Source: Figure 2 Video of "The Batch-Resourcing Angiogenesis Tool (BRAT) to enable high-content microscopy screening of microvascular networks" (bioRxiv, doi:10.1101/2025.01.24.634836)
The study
The authors present BRAT, software that segments, skeletonises and measures vessel-like structures in large batches of fluorescence images, and compare it with existing tools including AngioTool.

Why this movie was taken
It is the live-imaged test culture for the software. GFP-expressing human aortic endothelial cells (TeloHAEC-GFP; green) were mixed 1:5 with human adipose-derived mesenchymal stem cells (ASC52; no label described, so not expected to be visible) and grown on flat plastic in complete vascular medium, renewed on days 3 and 6. An in-incubator widefield microscope (4x) took an image every 10 min from hour 18 to hour 165 of culture (886 timepoints). Three panels show the same field: Original (GFP), AngioTool overlay (red lines, blue dots) and BRAT overlay (yellow-orange and red lines). The paper gives no key to the overlay colours; they are software output, not stains. AngioTool analysed only every tenth image. The illumination is uneven. No clock or scale bar is visible in the frames seen; the movie's 267 frames are fewer than the timepoints, and exact frame spacing is not stated.

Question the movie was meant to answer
How does the arrangement of the endothelial cells change over about a week, if at all, and how do the two programs trace it?

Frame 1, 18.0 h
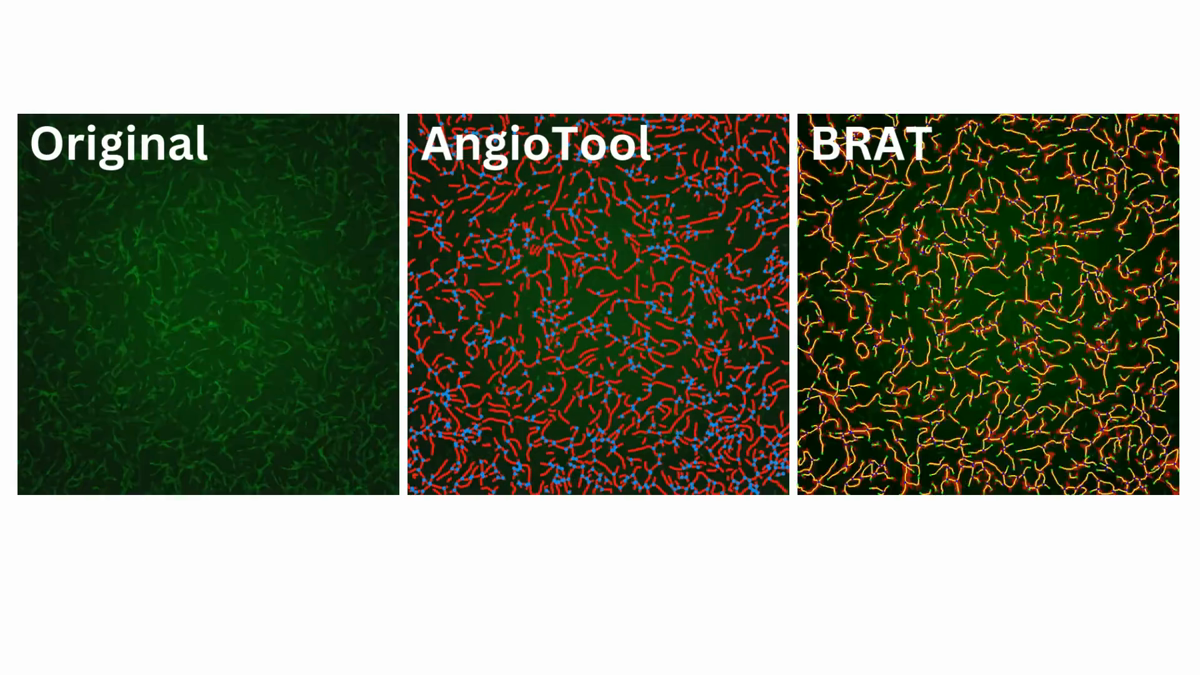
This co-culture pairs human aortic endothelial cells, which carry GFP, with unlabelled adipose-derived mesenchymal stem cells, presumably the majority at 1:5. The stem cells probably fill much of the dark space between endothelial cells, but nothing here shows them. In other co-cultures of this kind, stromal cells secrete VEGF, HGF and angiopoietin-1 and lay down matrix. Endothelial cells then elongate, migrate, join through VE-cadherin contacts and assemble into branching cords, some of which gain lumens and pericyte-like support. The experiment asks whether such a network forms over about a week, and how faithfully each program follows it.

At 18 h the endothelial cells have attached and many have already elongated, but they have not built a continuous network. The GFP signal is dim and broken into short, variously oriented strands, probably single cells or short chains of a few. BRAT's tracing agrees: most pieces are short with free ends, with some small branched clusters, more crowded along one edge of the field. Many marked junctions may be neighbouring or crossing cells rather than true vessel branches, since GFP fills cells and does not report junctions or lumens. The broad central glow is uneven illumination, not denser endothelium.

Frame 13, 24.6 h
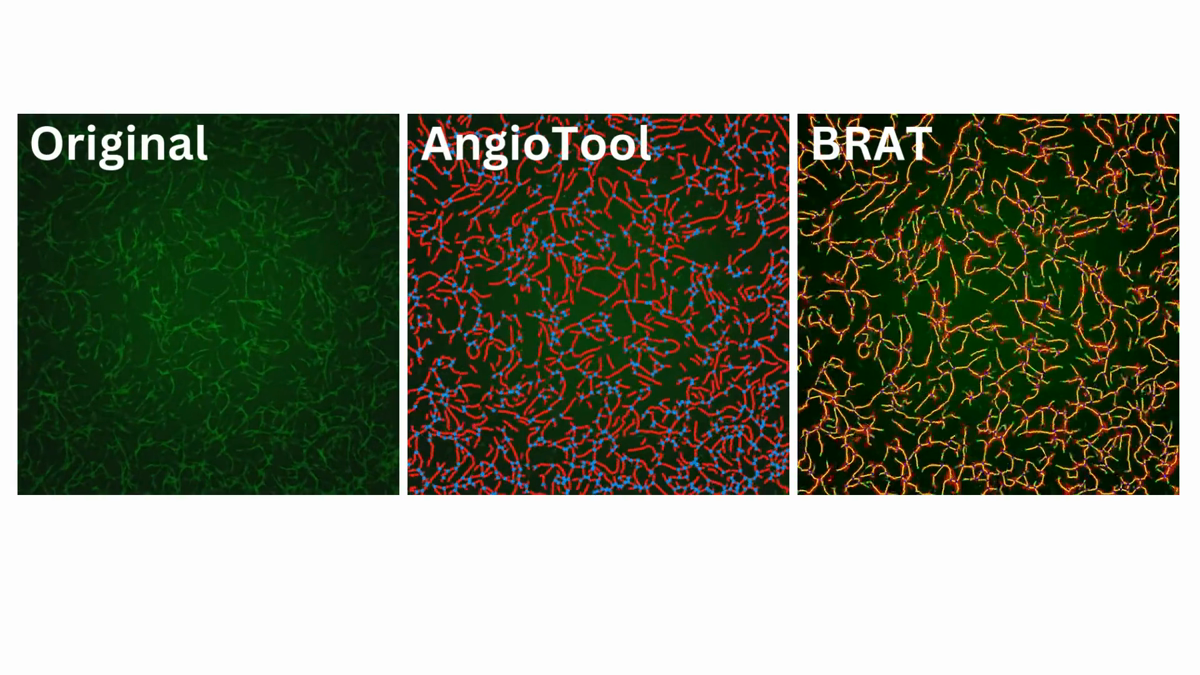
The endothelial cells are rearranging locally, but have not yet joined into a field-wide network. Over these 6.6 h the GFP strands become somewhat longer and more slender. Some gather into small star-shaped groups left of centre and into a longer chain on the right, while the gaps beside them, notably toward the upper right, open a little. The change is gradual, with no sudden phase. A small ring of cells at the left stays in place throughout, so some arrangements hold while neighbours shift.

Endothelial cells elsewhere crawl roughly 10-30 µm/h, enough to reach a neighbour in this time. Probably they extend protrusions, touch and adhere, guided by stem-cell matrix and growth factors. Stem cells pushing or pulling them passively could look similar. Proliferation is not needed to explain this redistribution.

BRAT still traces many free ends. AngioTool marks more junctions along the crowded lower edge, but without a matching BRAT increase this is weak evidence for new branching.

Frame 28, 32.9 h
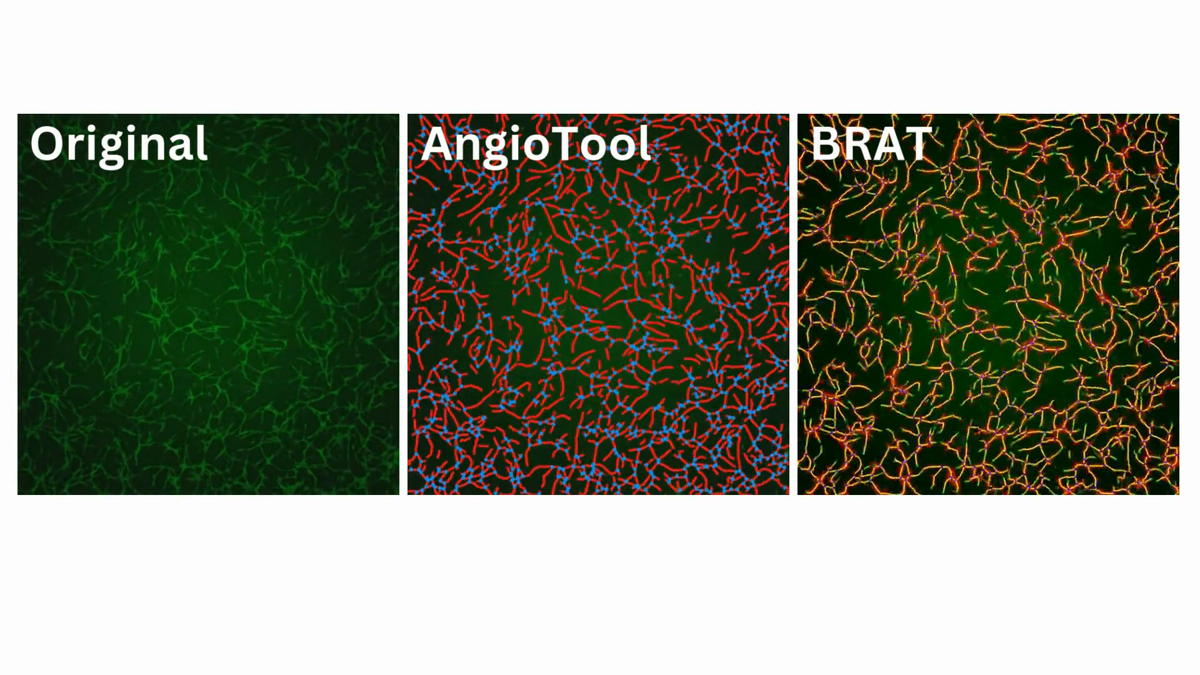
The endothelial cells are moving from scattered strands toward longer chains and small local meshes, though the field is still not one network. In the GFP image, curved strands now run more continuously, especially along the crowded lower edge, where several partly enclose polygonal spaces. BRAT also traces longer, more branched pieces there, so the case for real joining is stronger than at 24.6 h. Nearer the centre many strands still end freely, which fits a dependence on local cell density: close neighbours have less distance to bridge.

The change accumulates gradually. Probably elongated cells probe with their tips, adhere on contact and are then held in line by VE-cadherin junctions coupled to actomyosin tension, while poorly anchored contacts let go. That would lengthen chains and clear the spaces between them without needing more cells. Division could add to it, but single cells are not resolved, and some apparent joins may be cells merely overlapping.

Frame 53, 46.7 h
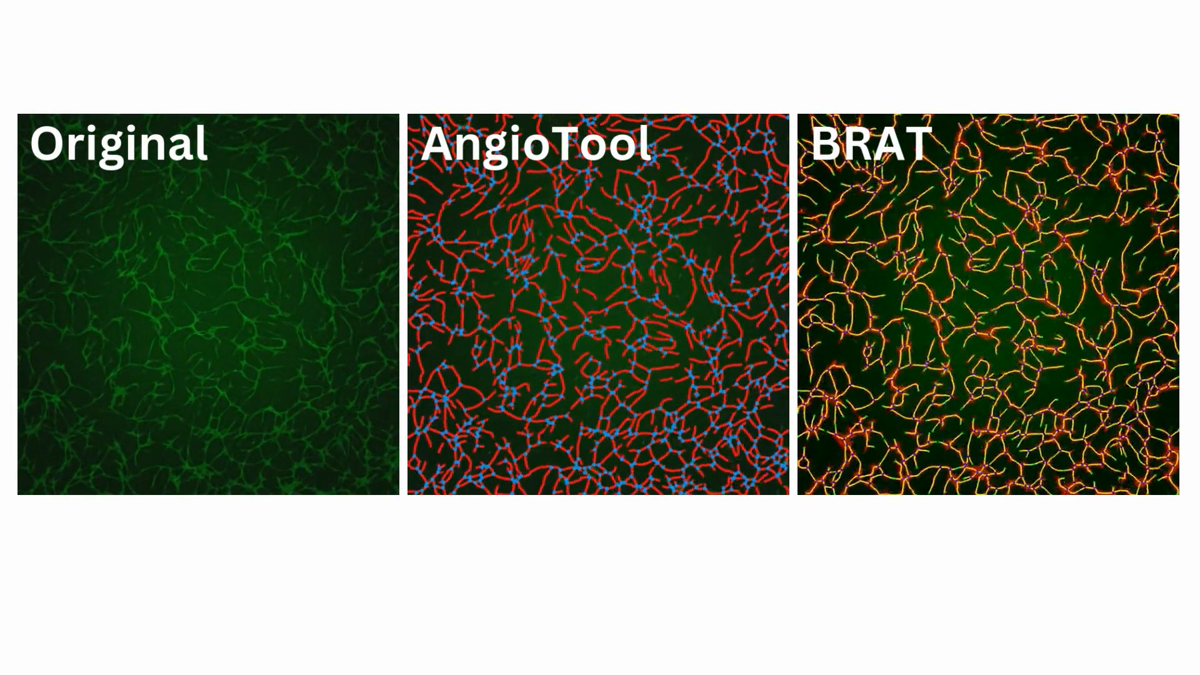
The endothelial cells are consolidating: fewer loose strands lie between longer, more continuous cords. Over these 13.8 h the GFP strands lengthen and small polygonal meshes spread along the lower edge and into its left corner, while BRAT follows longer chains left of centre and on the right. AngioTool marks fewer junctions and short pieces, though the strands look better joined. This fits a coarsening network, with neighbouring or crossing cells resolving into shared cords. The centre still has many free ends, so the network remains incomplete.

The change is gradual and much of the layout persists, which suggests that established contacts anchor the pattern while cells rearrange between them. Probably neighbouring cells align and zip together through VE-cadherin, and tension straightens the cords and clears side branches. Matrix laid down by the stem cells could stabilise these paths. Loss of isolated cells would also thin out the fragments, and the frames cannot exclude it.

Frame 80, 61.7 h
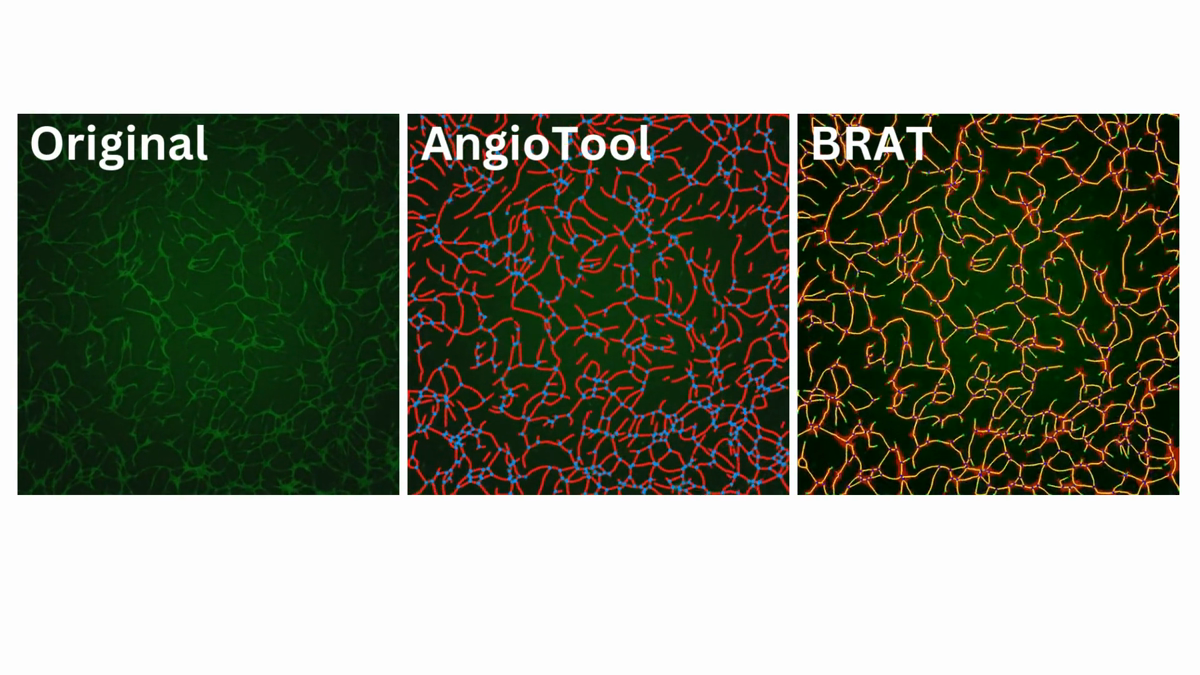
The endothelial cells hold their main pattern and prune it, but they are still joining up as well. Over these 15 h the main cords and star-shaped nodes keep nearly the same positions in GFP, while short strands between them disappear and gaps widen, mostly in the centre. The free ends AngioTool traces fall by about a third (roughly 470 to 300), yet total cord length falls only about 8% and closed loops increase. Loss of fragments alone would not add loops, so some ends are probably meeting neighbours. Many central cords still end freely, while the lower edge is already a continuous mesh.

Freely crawling cells should have scrambled this layout, so adhesion to neighbours and to stem-cell matrix probably holds the cords, although cells could still slide along them unseen. The lost strands may have been pulled into cords, or their cells may have retracted or died. GFP in the cords also dips by about 7%, so faint strands slipping below detection could exaggerate the loss. The sparser centre fits local density limiting joining, and nothing suggests that proliferation is filling the gaps.

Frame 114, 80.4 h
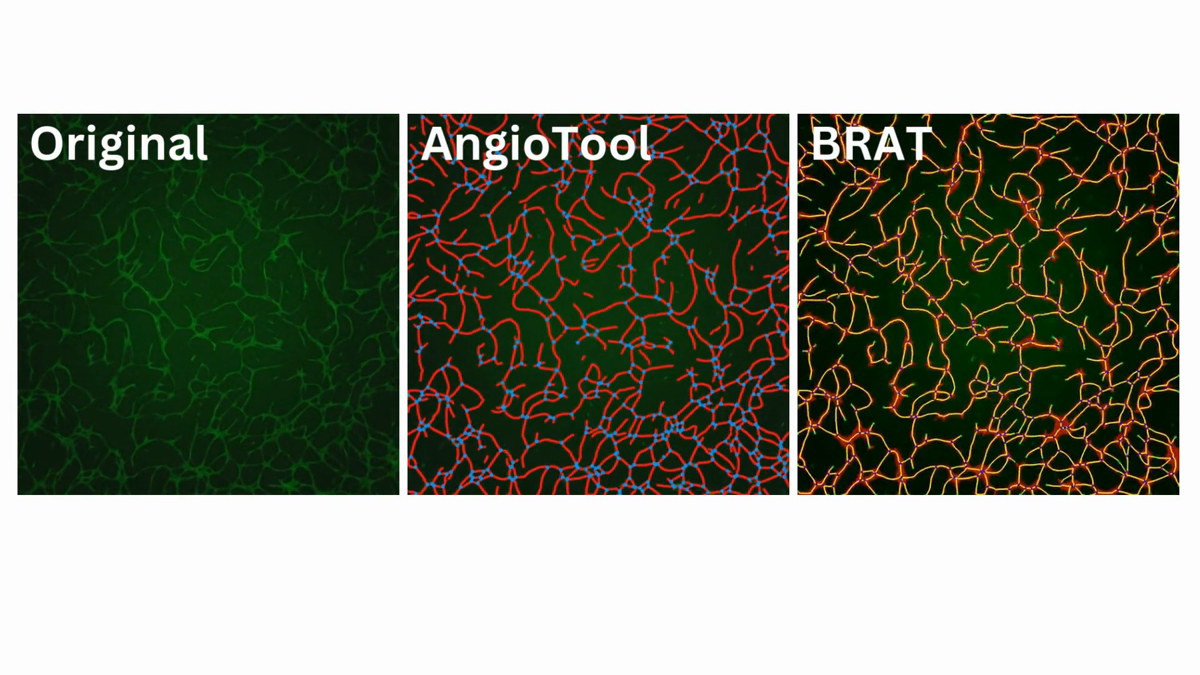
The endothelial cells keep the same framework and go on pruning it slowly. Over these 18.7 h the main central cords and nodes stay in place, and both programs lose more short, free-ended pieces between them, so the central gaps widen while the lower meshes persist.

The day-3 medium change is due about now, but its effect cannot be judged yet. The BRAT tracing shifts sideways for one image near 79 h, as if the plate had been handled. The GFP panel, which trails BRAT by several frames, has not yet shown such a shift. So exhausted factors remain a possible contributor to the loss. GFP in the cords has faded by about 8% over the interval, which would fit ageing medium, thinner cells or bleaching, and could push some faint strands below detection.

Within the lower right meshwork BRAT comes to trace a compact, many-armed node. In GFP this is a knot of short cords around tiny gaps that was already there at the start and tightens slightly. Its endothelial cells are drawing closer together rather than newly gathering, and BRAT merges what AngioTool still traces as several junctions.

Elsewhere, weakly attached cells probably retract into neighbouring cords or die, while adhesion to neighbours and stem-cell matrix holds the rest.

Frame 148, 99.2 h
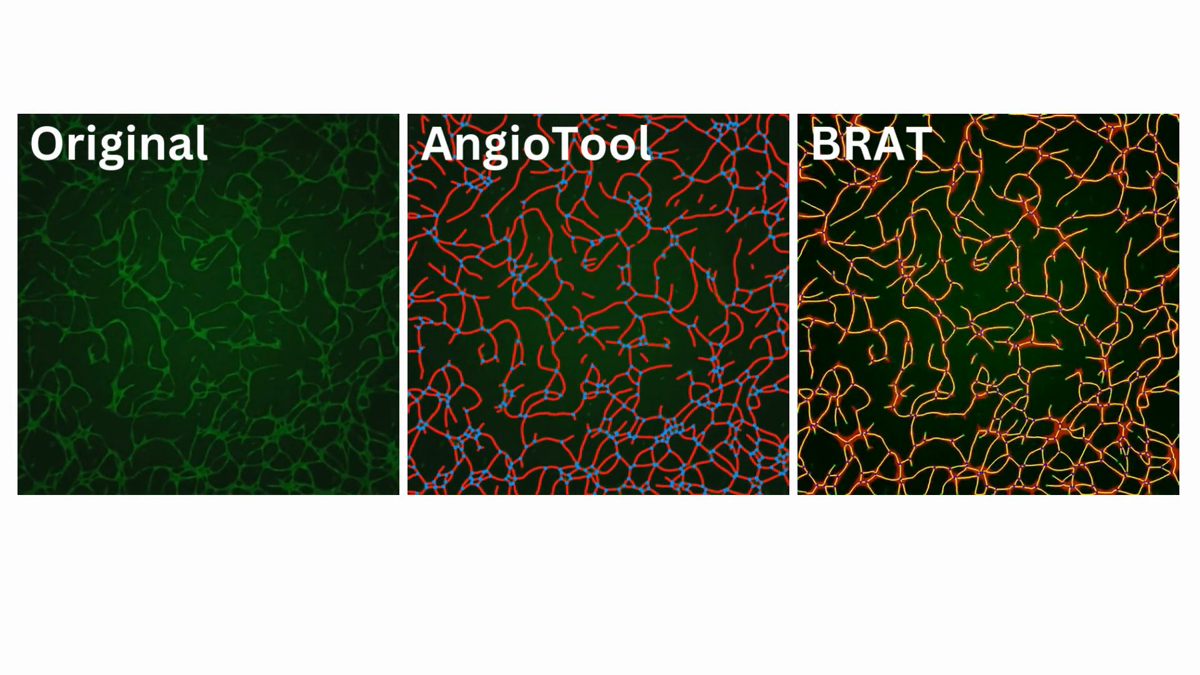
The endothelial cells brighten markedly in GFP while their framework remodels only slowly. Near 84 h the GFP image shifts sideways for about one image, probably when the plate was handled for the day-3 medium change. BRAT showed the same shift about 5 h earlier, so its panel runs ahead. Cord brightness had been falling slowly; within a few hours it turns upward, and by 99.2 h it is about a third above its 80.4 h level.

The rise occurs in every region, including a small isolated hook of cells at the left that has no second connection. Gathering of cells into cords therefore cannot be the whole cause. The background hardly changes and the cords do not sharpen, so illumination or focus is also unlikely. Probably each cell holds more GFP, or is thicker, after receiving fresh nutrients and serum factors. The timing suggests this, but there is no unfed control.

The cells do not respond with a burst of new cords: central cords, loops and nodes keep their places, a few more free ends and fragments drop out of both tracings, and the emptied gaps do not refill although brighter cells should now be easier to see. That favours retraction or death over fading for the earlier losses. Mature VE-cadherin contacts and stem-cell matrix probably balance tension in the cords.

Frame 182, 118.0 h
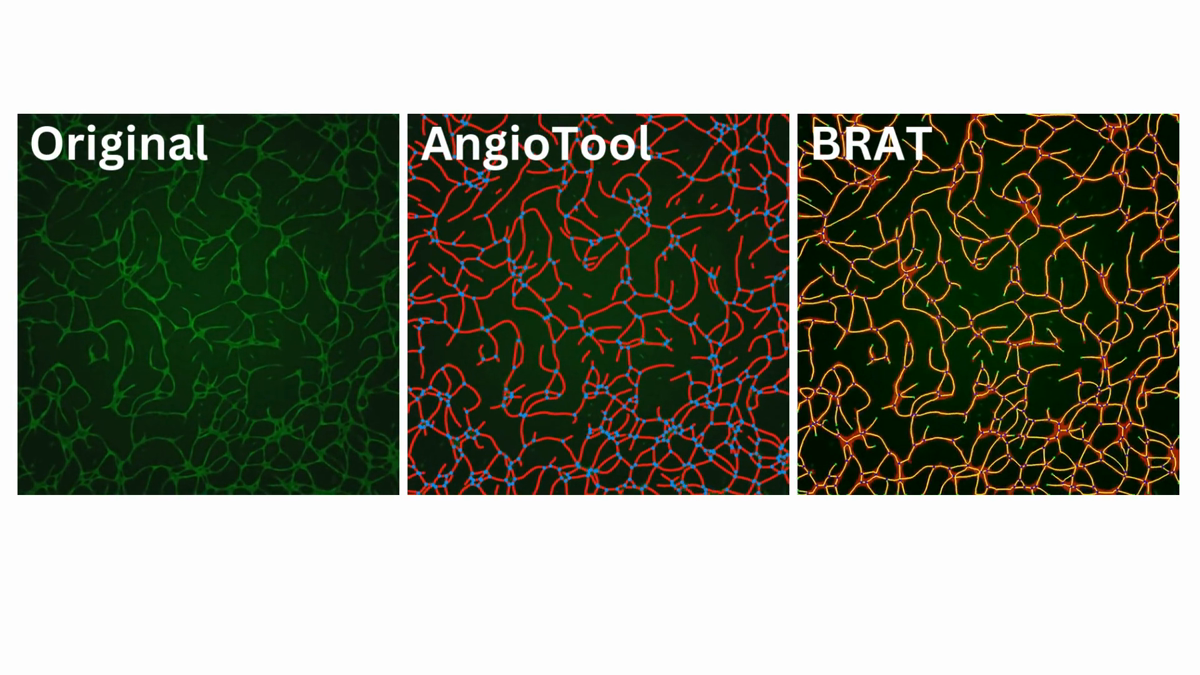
The endothelial network is remodelling slowly, but it has not stopped: near the centre, free tips are still closing gaps. A forked, curled strand there had two open neighbours. Over these 18.8 h a free-ended cord beside it lengthens until it meets the fork, and the fork's own long arm extends almost to the next node. Endothelial tips can therefore still advance and find partners when one lies nearby, probably adhering through VE-cadherin on contact. Most other central cords and loops drift only slightly, the larger gaps stay open, and the dense lower meshwork shifts its small compartments while its many-armed knot persists.

The isolated hook of cells at the left behaves differently: it keeps its curl, its place and its free ends. Lacking a second connection does not by itself doom a strand, so stem-cell matrix or contacts probably anchor it.

GFP in the cords rises by a further sixth or so and levels off by the end, without a matching change in background. The brightening that began after the plate was moved is thus slow and saturating, as expected if GFP accumulates in cells to a new balance of synthesis and loss.

Stable architecture need not mean still cells, since endothelial cells could slide within cords unseen. GFP reports neither lumens nor stem-cell coverage.

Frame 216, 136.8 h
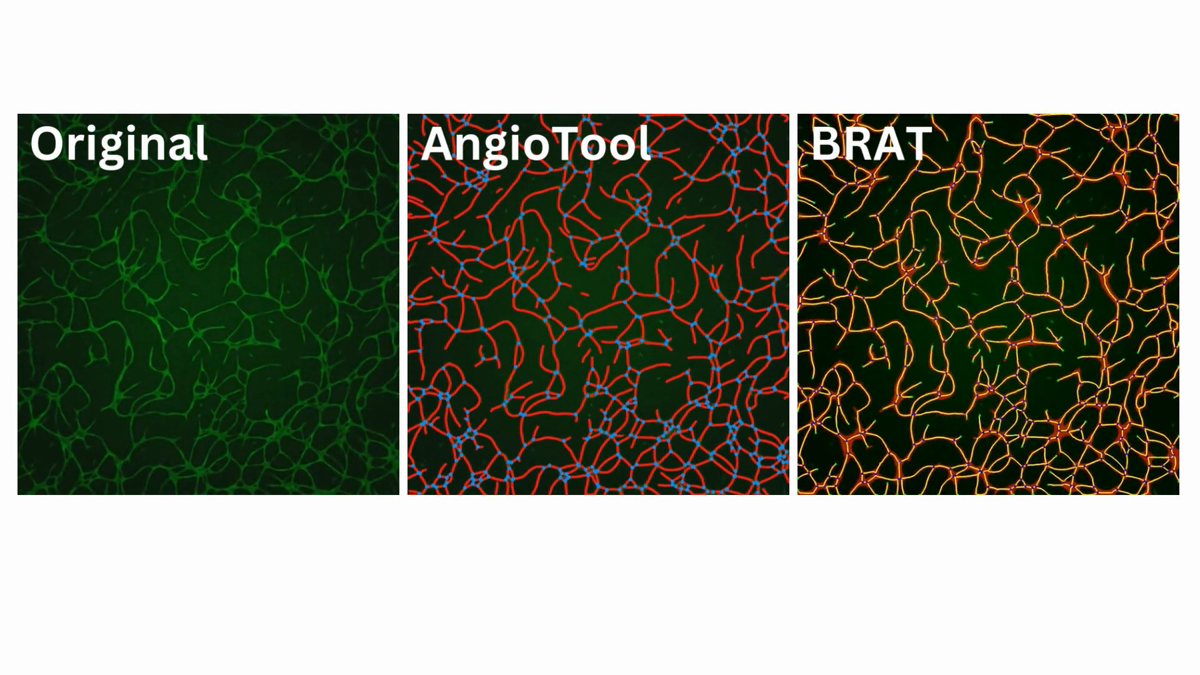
The endothelial network changes less than in any interval so far, yet it still makes an occasional join. In the first part of the interval the long arm of the forked central strand reaches the neighbouring node, so what had been a free-ended curl becomes part of a closed loop. In the left centre a small side spur grows across toward a parallel strand. The rest of the framework, including the isolated hook at the left, keeps its place, and the large gaps stay open. This fits a limit set by reach: tips bridge a short gap but not a wide one.

GFP in the cords peaks early in the interval and then begins a slight decline. These cells have now spent about two days on the medium they received when the plate was moved, and the signal also drifted down before that exchange. The reporter may therefore follow the age of the medium, although bleaching or thinner cells could add to the decline.

The architecture does not follow it: no wave of retraction accompanies the ageing medium, so depletion is unlikely to be the main cause of the early thinning. The remaining cells probably rely on adhesion and on locally supplied stem-cell factors and matrix, though loss of the weakest cells earlier could also explain it. Any division here is too limited, or too balanced by death, to change the architecture.

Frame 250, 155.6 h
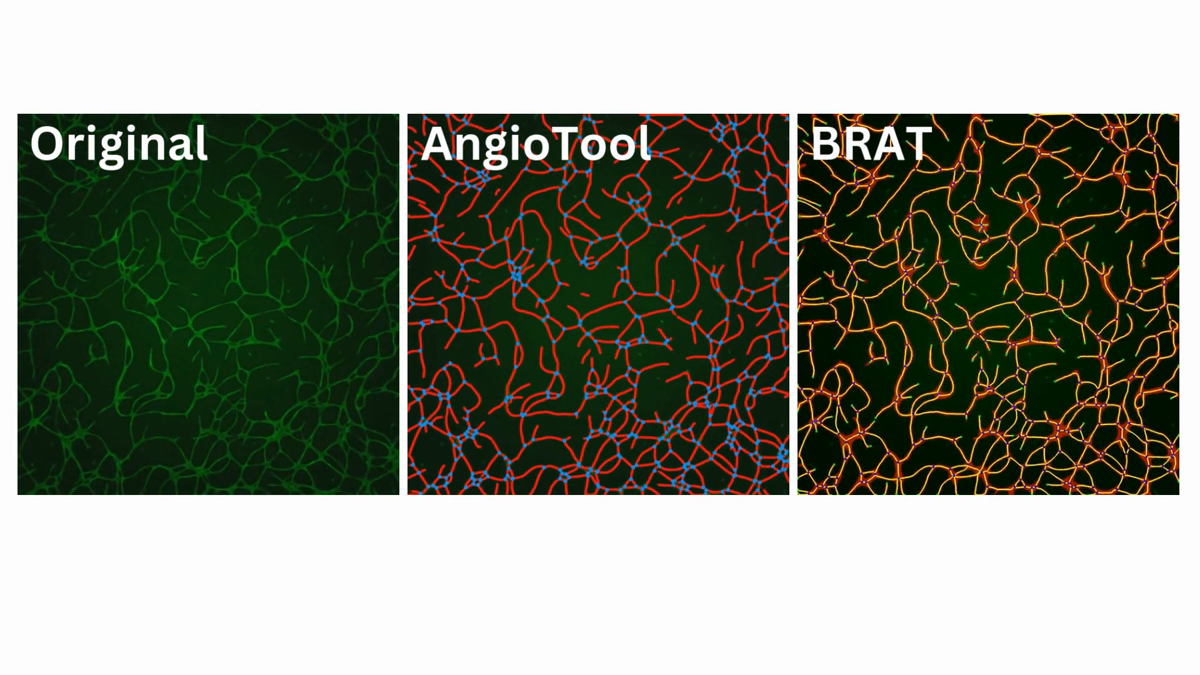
The endothelial network keeps its framework, with one more small join. In the left centre the side spur reaches its neighbour early in the interval, and the strut then persists, so joining by tip contact continues at a low rate. Otherwise central cords, loops and the isolated hook barely move, the wide gaps stay open, and the lower meshwork shifts slightly.

The cords become fainter in GFP by about 9% and slightly narrower, while the background falls much less. The cells are probably thinning or losing GFP as the medium ages, although bleaching and focus cannot be excluded. Both programs still follow the cords, so this is not evidence of regression.

The day-6 medium change cannot be judged in GFP here. BRAT, which runs ahead of the GFP panel, shifts sideways for one image near 154 to 155 h, like the earlier shift near 79 h, and this is probably the plate being handled again. The GFP image has not reached that moment, so its stability says nothing about the cells' response to fresh medium.

BRAT's compact star in the upper centre appears with that shift, in a single step and not attached to any slowly converging cords. That is too abrupt for cells gathering and suggests something that arrived with the handling. GFP cannot confirm it while it lags.

